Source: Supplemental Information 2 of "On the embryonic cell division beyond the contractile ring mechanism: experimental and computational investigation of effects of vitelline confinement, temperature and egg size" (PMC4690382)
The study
The authors film the first division of large eggs from two species, the acorn worm Saccoglossus kowalevskii and the frog Xenopus laevis. They extract cell outlines and compare the shape changes with a computer model of a cell constricted by a contracting furrow. They ask how temperature, egg size and the vitelline membrane (the envelope around the egg) affect division.

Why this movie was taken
It is raw time-lapse of S. kowalevskii at 26 °C, one of two temperatures compared (the other is 18 °C). Eggs from one female were fertilised in vitro with sperm from one male and kept inside their vitelline envelopes, in a glass dish on a temperature-controlled stage. One panel shows many eggs, through a dissecting microscope with a 10× lens; no fluorescent marker is described. Eggs are about 400 µm across. There is no clock or scale bar; the methods state 4 frames per second, but the real time between movie frames is uncertain, and many frames are repeats.

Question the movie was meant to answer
How do the shape of the dividing egg and the size of its vitelline envelope change over time at this temperature?

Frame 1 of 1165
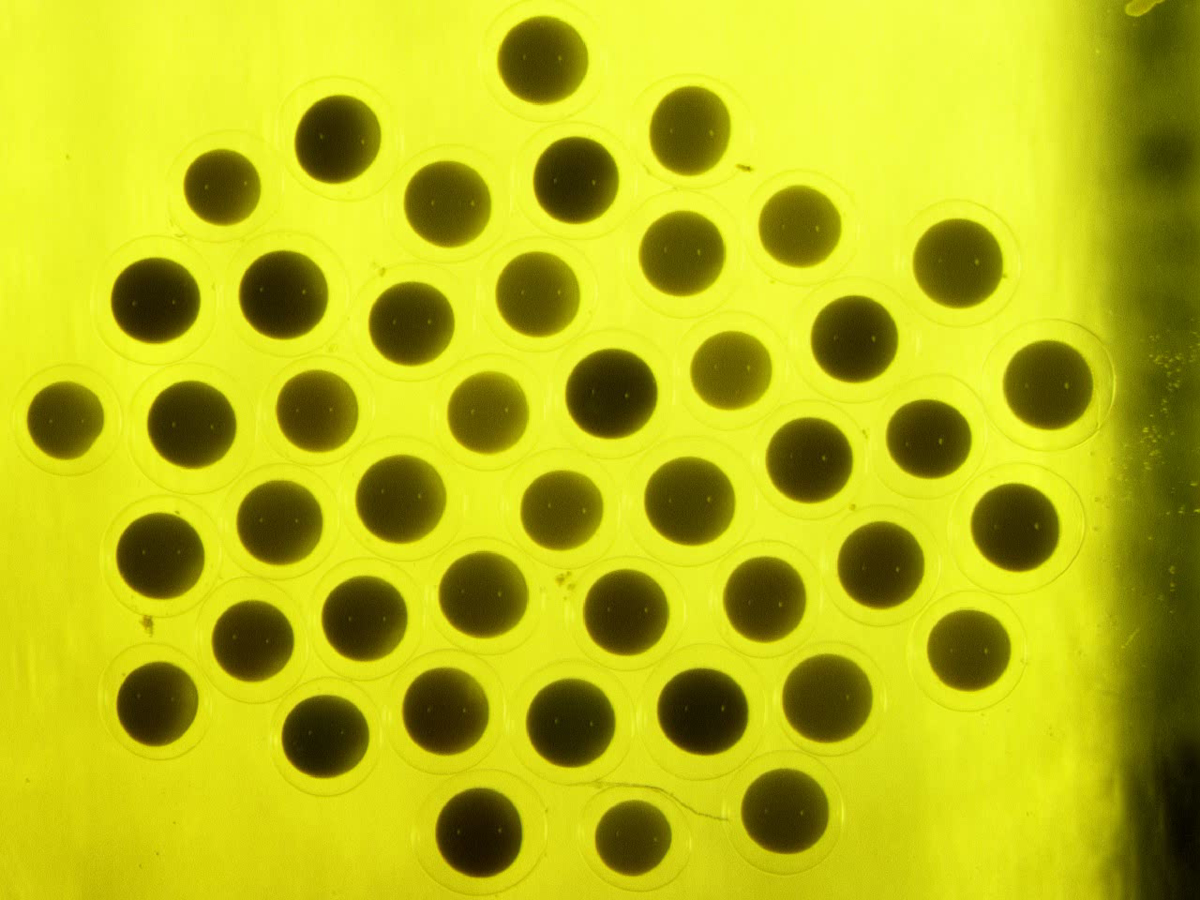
Each egg is a single large zygote, packed with yolk that blocks the transmitted light and hides the nucleus and spindle, so its outline is the main readout. Around each one, a thin, transparent vitelline envelope stands well clear of the cell, leaving a wide fluid-filled perivitelline space. In many marine eggs, fertilisation triggers cortical granule exocytosis, and the released material draws in water and lifts the envelope. The raised envelopes here fit activated eggs, though the lifting itself happened before this frame.

In animal zygotes generally, the mitotic spindle directs RhoA activity to the equatorial cortex, where actin and myosin II build a contractile ring. Ring tension must then deform the cell against cortical tension and cytoplasmic viscosity. The experiment follows that deformation at 26 °C, and asks whether the envelope changes size and could confine the lengthening cell.

At present the roughly forty eggs are undivided: none shows a clear furrow or two blastomeres. Most are nearly round, as expected when cortical tension is fairly even, while a few are slightly oval or flattened, perhaps from early cortical activity or simply natural variation. Their stage within the first cell cycle cannot be read from this frame. Eggs also differ in size and opacity, probably reflecting differences in yolk content or thickness, despite sharing one mother.

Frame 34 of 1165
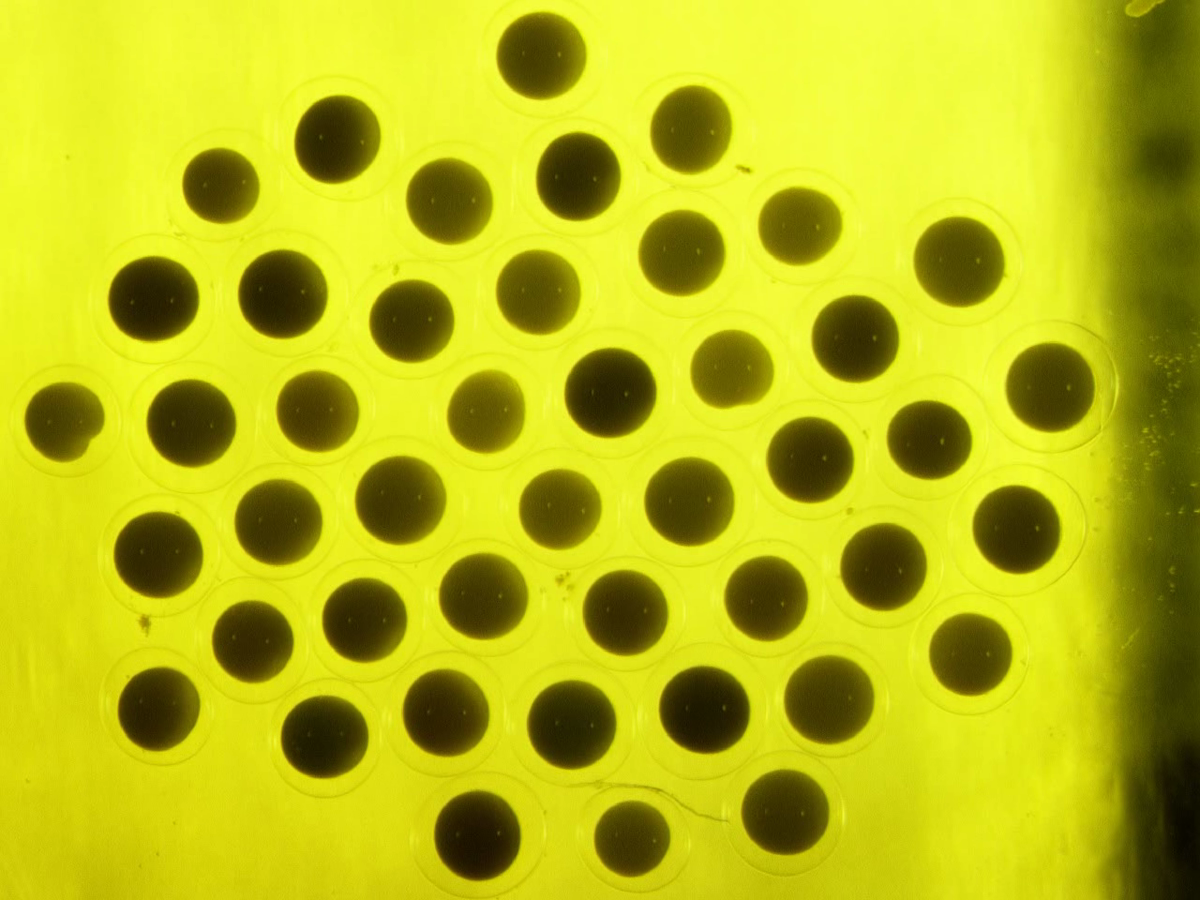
A few zygotes are starting to deform locally, while most remain round and undivided. The clearest is the egg at the outer edge of the cluster, farthest from the dark dish margin: the side already flattened in the first frame becomes a small notch, which deepens and persists while its opposite side stays convex. One paler egg near the cluster's centre later gains a slight bump and indentation at one edge, and a few others flatten subtly.

A one-sided notch could be the start of a unilateral cleavage furrow, where the cortex nearest the spindle probably receives the RhoA cue first and actomyosin contracts there before the ring extends around the egg. It could also be a pre-cleavage cortical contraction, since no egg has yet split. The early flattening of the notched egg now looks more like cortical activity than natural variation. Differences in onset show imperfect synchrony among siblings. The envelopes show no clear size change and still stand clear of the cells, so they are unlikely to press on these first indentations.

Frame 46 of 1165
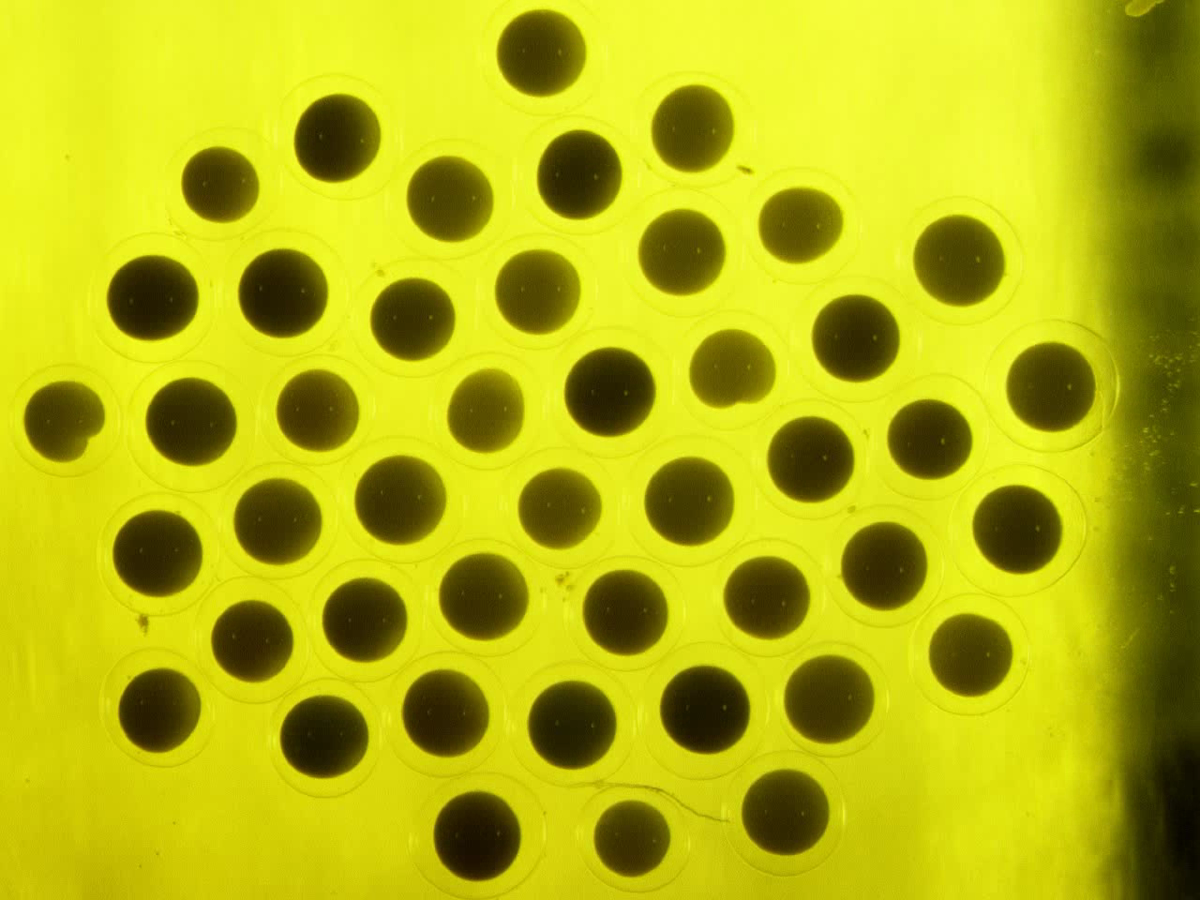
The two most advanced zygotes are deepening their indentations from one side, which strengthens the case for unilateral cleavage furrows over a passing cortical contraction. In the outermost egg the notch now cuts further in, between two rounded shoulders, while the opposite cortex stays convex. The pale egg near the cluster's centre follows the same course: its slight dent has become a distinct notch beside a small rounded lobe. Neither egg has split.

A furrow that starts on one side probably reflects a spindle lying off-centre, so the nearest cortex is signalled first. Actomyosin there would pull the surface inward, while the yolky cytoplasm and the tension of the unfurrowed cortex resist, which fits the gradual deepening.

Most siblings remain unfurrowed, though some are oval or flattened, so division is still poorly synchronised. The envelopes show no clear size change, and a fluid gap still separates them from the furrowing cells.

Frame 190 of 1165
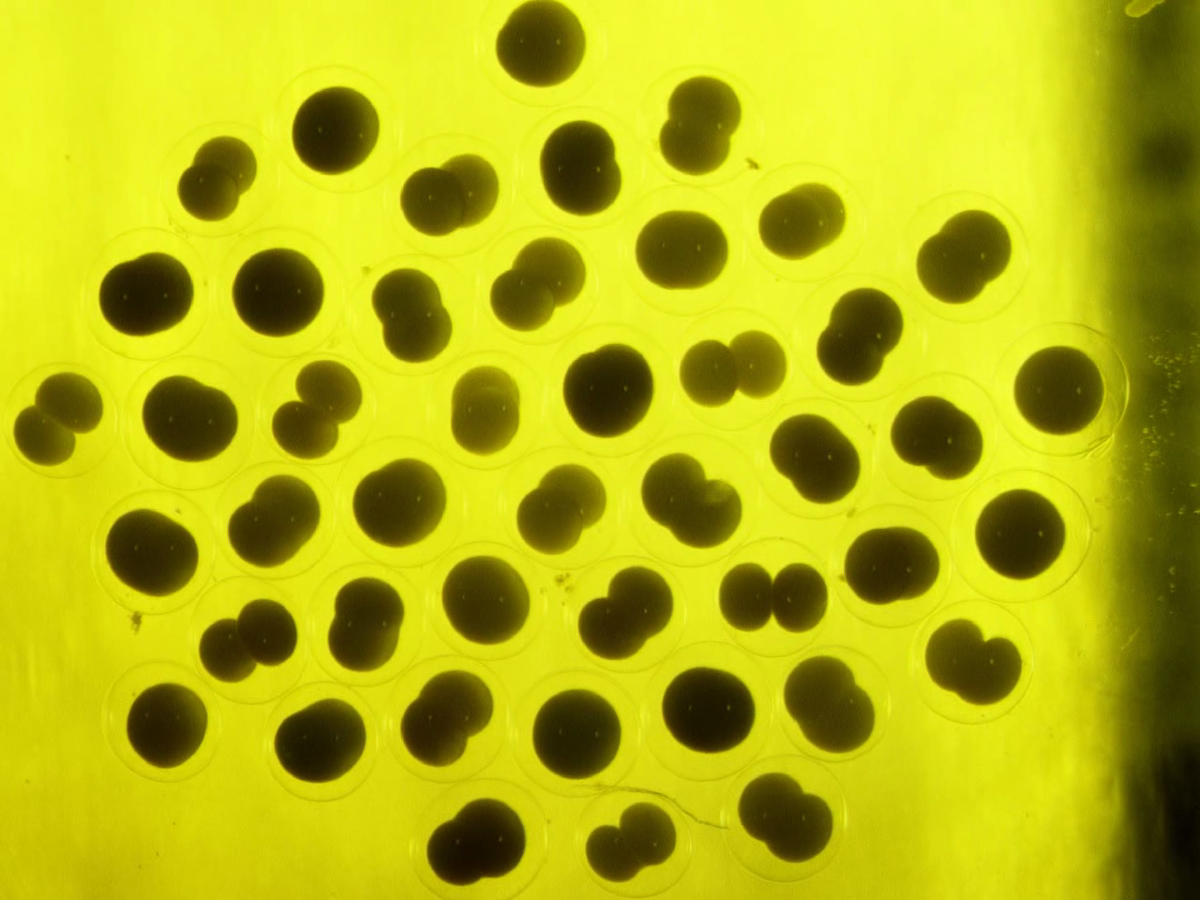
Most zygotes are now cleaving, and the two leaders have progressed from a one-sided notch to two roughly equal, rounded lobes. This confirms that their early indentations were cleavage furrows. Many siblings follow the same course: they become slightly oval, indent on one side, and the furrow then cuts toward the far cortex. One egg that was round before has overtaken many others, pinching from both sides at once. It may be a different view of the same unilateral furrow, with the leading edge facing toward or away from us, rather than a different mechanism.

As the furrow deepens, actomyosin probably squeezes yolky cytoplasm toward the poles while cortical tension rounds each half. The cells lengthen, so the fluid gap at their ends narrows sharply. The envelopes stay round and have widened by only about 2% since the start, far less than the cells lengthen, so they could now begin to limit further lengthening. Several laggards, mostly dark eggs, remain nearly round; heavier yolk might slow them. The optics cannot show whether cytoplasmic bridges remain.

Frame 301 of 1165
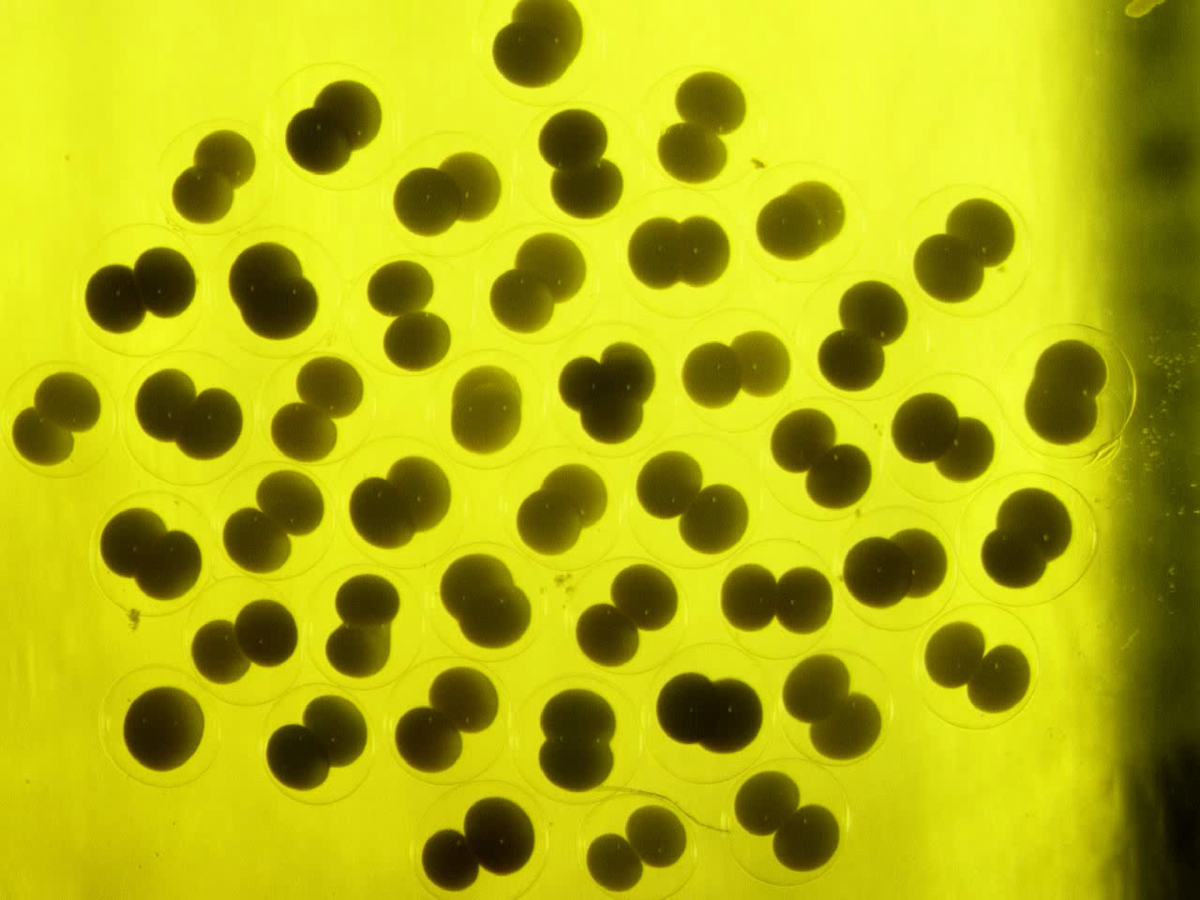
Nearly all the zygotes have now furrowed, and many are two rounded blastomeres joined at a narrow contact. Most of the dark laggards went from round or barely notched to clearly two-lobed within this interval. Their delay therefore seems to lie mainly in when the furrow starts, which weakens my earlier suggestion that heavy yolk slows them. The leaders barely change shape, so their furrowing has largely finished, and cortical tension probably keeps each half round.

One dark egg near the cluster's centre forms three lobes, with a notch on one side followed closely by two more. A multipolar spindle, perhaps after polyspermy, could signal several equatorial zones within one cycle, though no spindle is visible. The round egg at the cluster's lower edge remains unfurrowed; it may be unfertilised, arrested or late.

The envelopes stay round even where blastomeres nearly reach them, so any confinement is too weak to distort them visibly. They are now about 3% wider than at the start, so they are slowly swelling rather than holding a fixed size.

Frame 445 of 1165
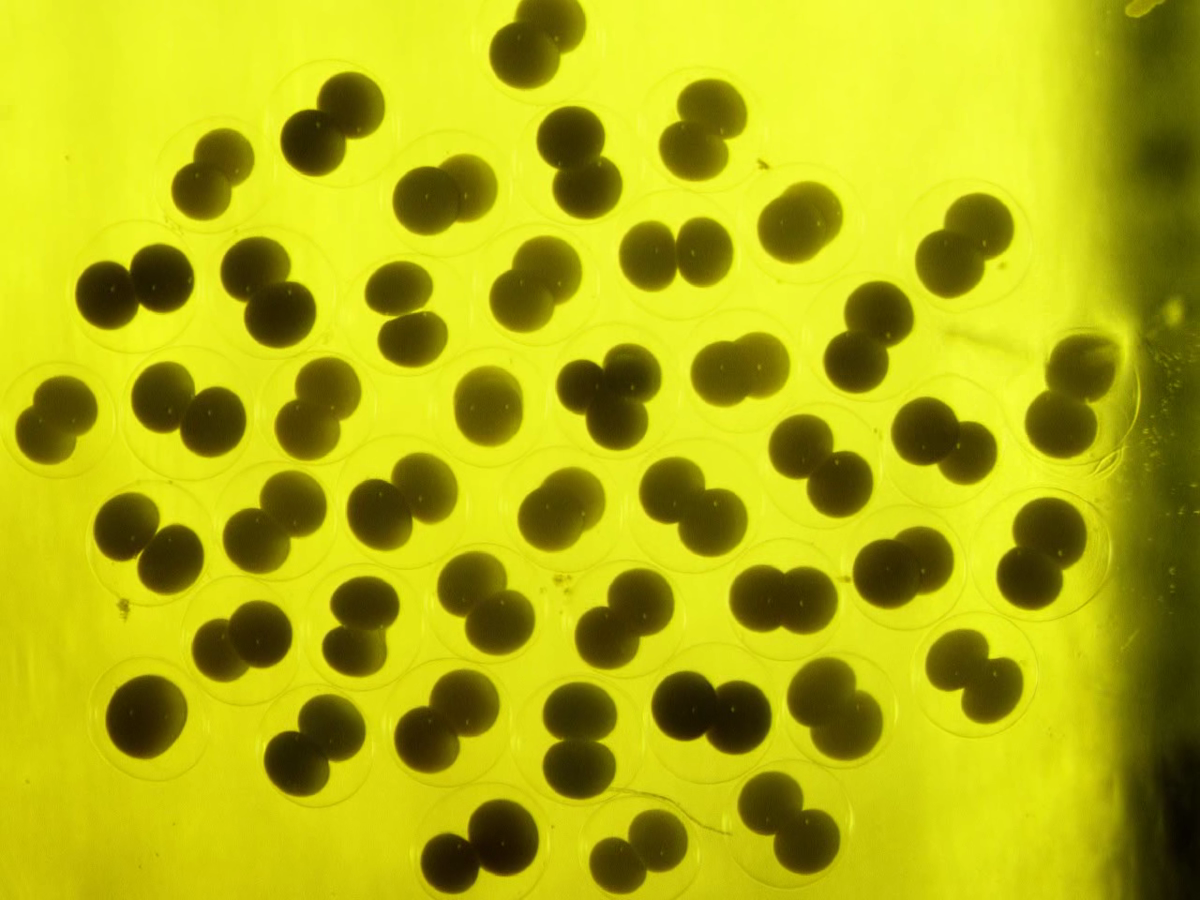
The late dividers are finishing cytokinesis while several earlier ones move into a phase in which the two blastomeres press back together. The egg beside the dark dish margin and several dark siblings go from a shallow waist to two distinct lobes, so their rings, once started, seem to complete the same programme as the leaders.

In some eggs that had already split, the blastomeres flatten into ovals along their shared face, or the narrow waist widens as the halves draw closer. Falling cortical tension after mitosis, together with cell adhesion, could cause this. Elastic push from the envelope is another possibility, but the envelopes stay round and are still widening slightly, which should loosen rather than tighten any confinement. Overlapping halves elsewhere, as in the pale central egg that now shows a single oval outline, may instead be rotation rather than reversed cleavage.

The three-lobed egg keeps its lobes, and the unfurrowed egg stays single, making mere lateness less likely. A passing blurred object distorts the outline of the margin egg's upper blastomere.

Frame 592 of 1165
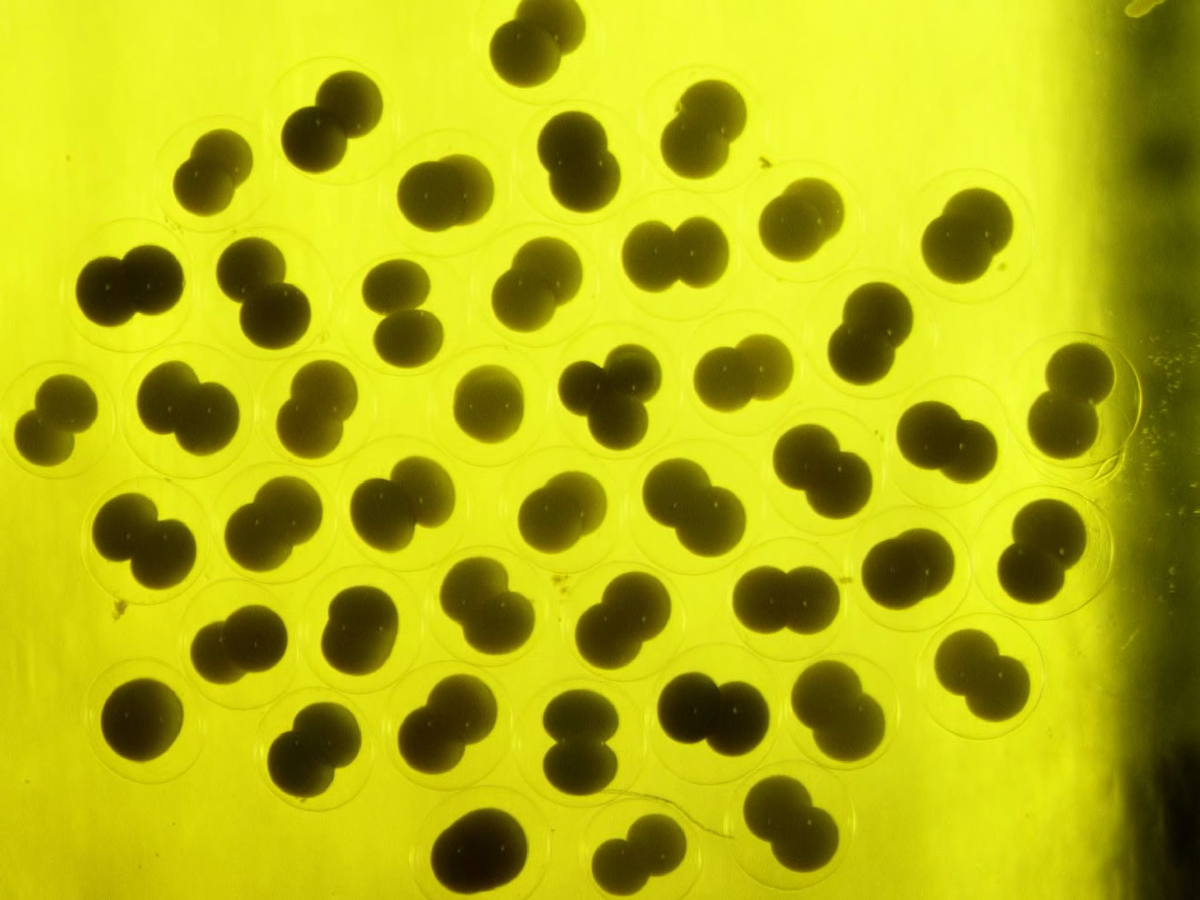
Most embryos are now in the phase that follows cleavage, in which the two blastomeres draw together and flatten against each other. Across the cluster narrow necks become broad contacts and pairs shorten end to end, gradually and at different times. So many pairs do this that rotation alone is an unlikely explanation. Cell adhesion spreading along the shared face, with cortical tension falling after mitosis, probably drives it, as in other early embryos. Fluid gaps reopen at the poles while the envelopes are, if anything, slightly wider, by now about 4% more than at the start. This weakens my suggestion that elastic push from the envelope brings the halves together.

Two embryos at the lower side of the cluster go further, from clearly two-lobed to one almost smooth oval. The unequal, dark one closes its notch fairly quickly. Its furrow may have regressed, leaving a binucleate cell, but tight apposition or rotation could look the same, since no membrane is visible inside.

A few pairs still keep narrow waists, the three-lobed embryo is unchanged, and the unfurrowed egg remains single.

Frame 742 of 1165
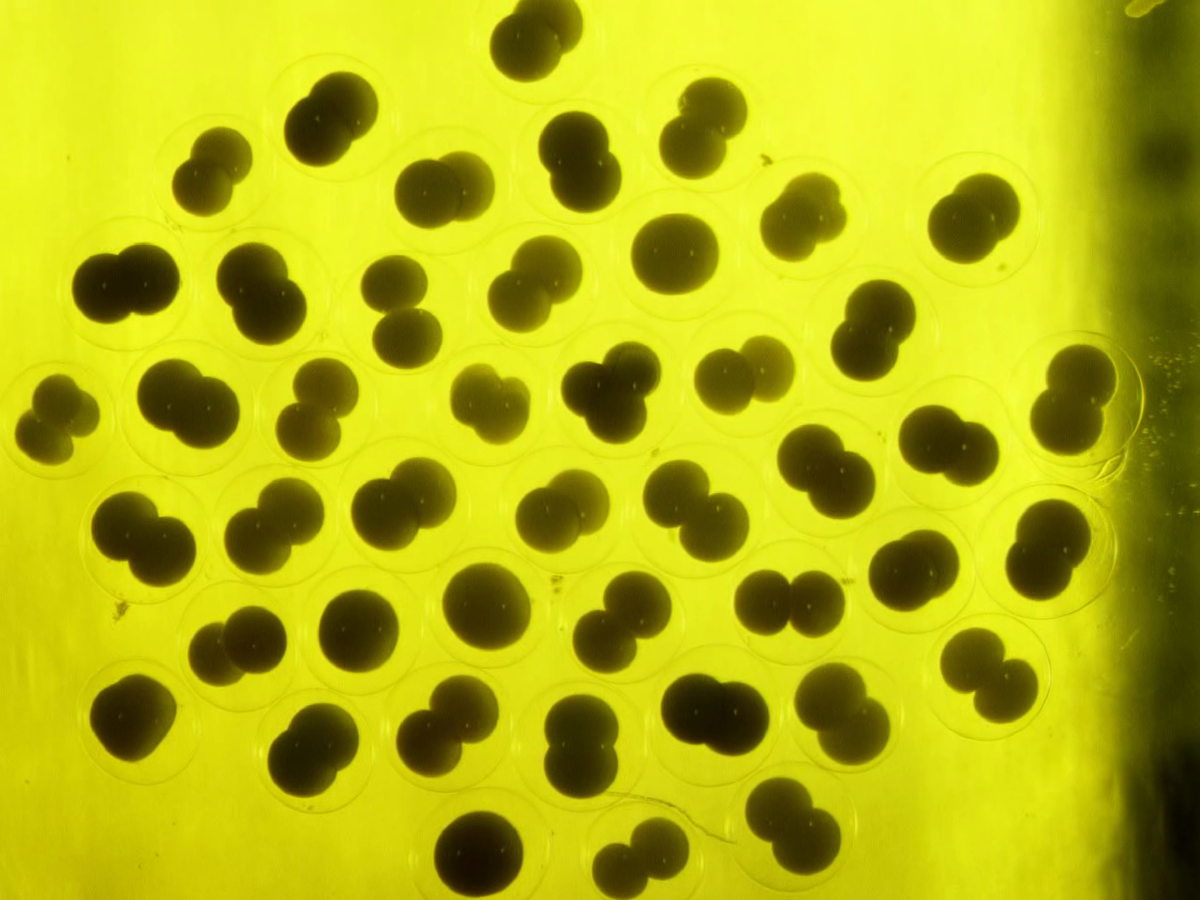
The leading embryos are entering second cleavage, while several others have lost their first furrow. The outermost leader goes from two lobes to three, and the pale central embryo, round for a while, becomes lobed again; another pale embryo near the upper side indents too. The first to cleave thus lead again, as expected if each embryo keeps its own cycle clock. Other pairs reverse their flattening, with blastomeres rounding and waists narrowing, probably as cortical tension rises toward mitosis.

Four embryos instead become single, smooth, nearly round outlines. One closes a clear waist quickly, then rounds slowly. Three of them return to almost exactly the silhouette area of the undivided zygote, and the fourth to about 92% of it. They therefore hold both blastomeres in one rounded body, which makes rotation of a pair unlikely. Furrow regression, leaving a binucleate cell, would do this, but so would two blastomeres pressed tightly enough to share one smooth surface; nuclei and membranes are hidden.

The unfurrowed egg becomes angular late on, through either uneven cortical contraction or deterioration. The three-lobed embryo compacts slightly. The envelopes stay round and are now about 5% wider than at the start.

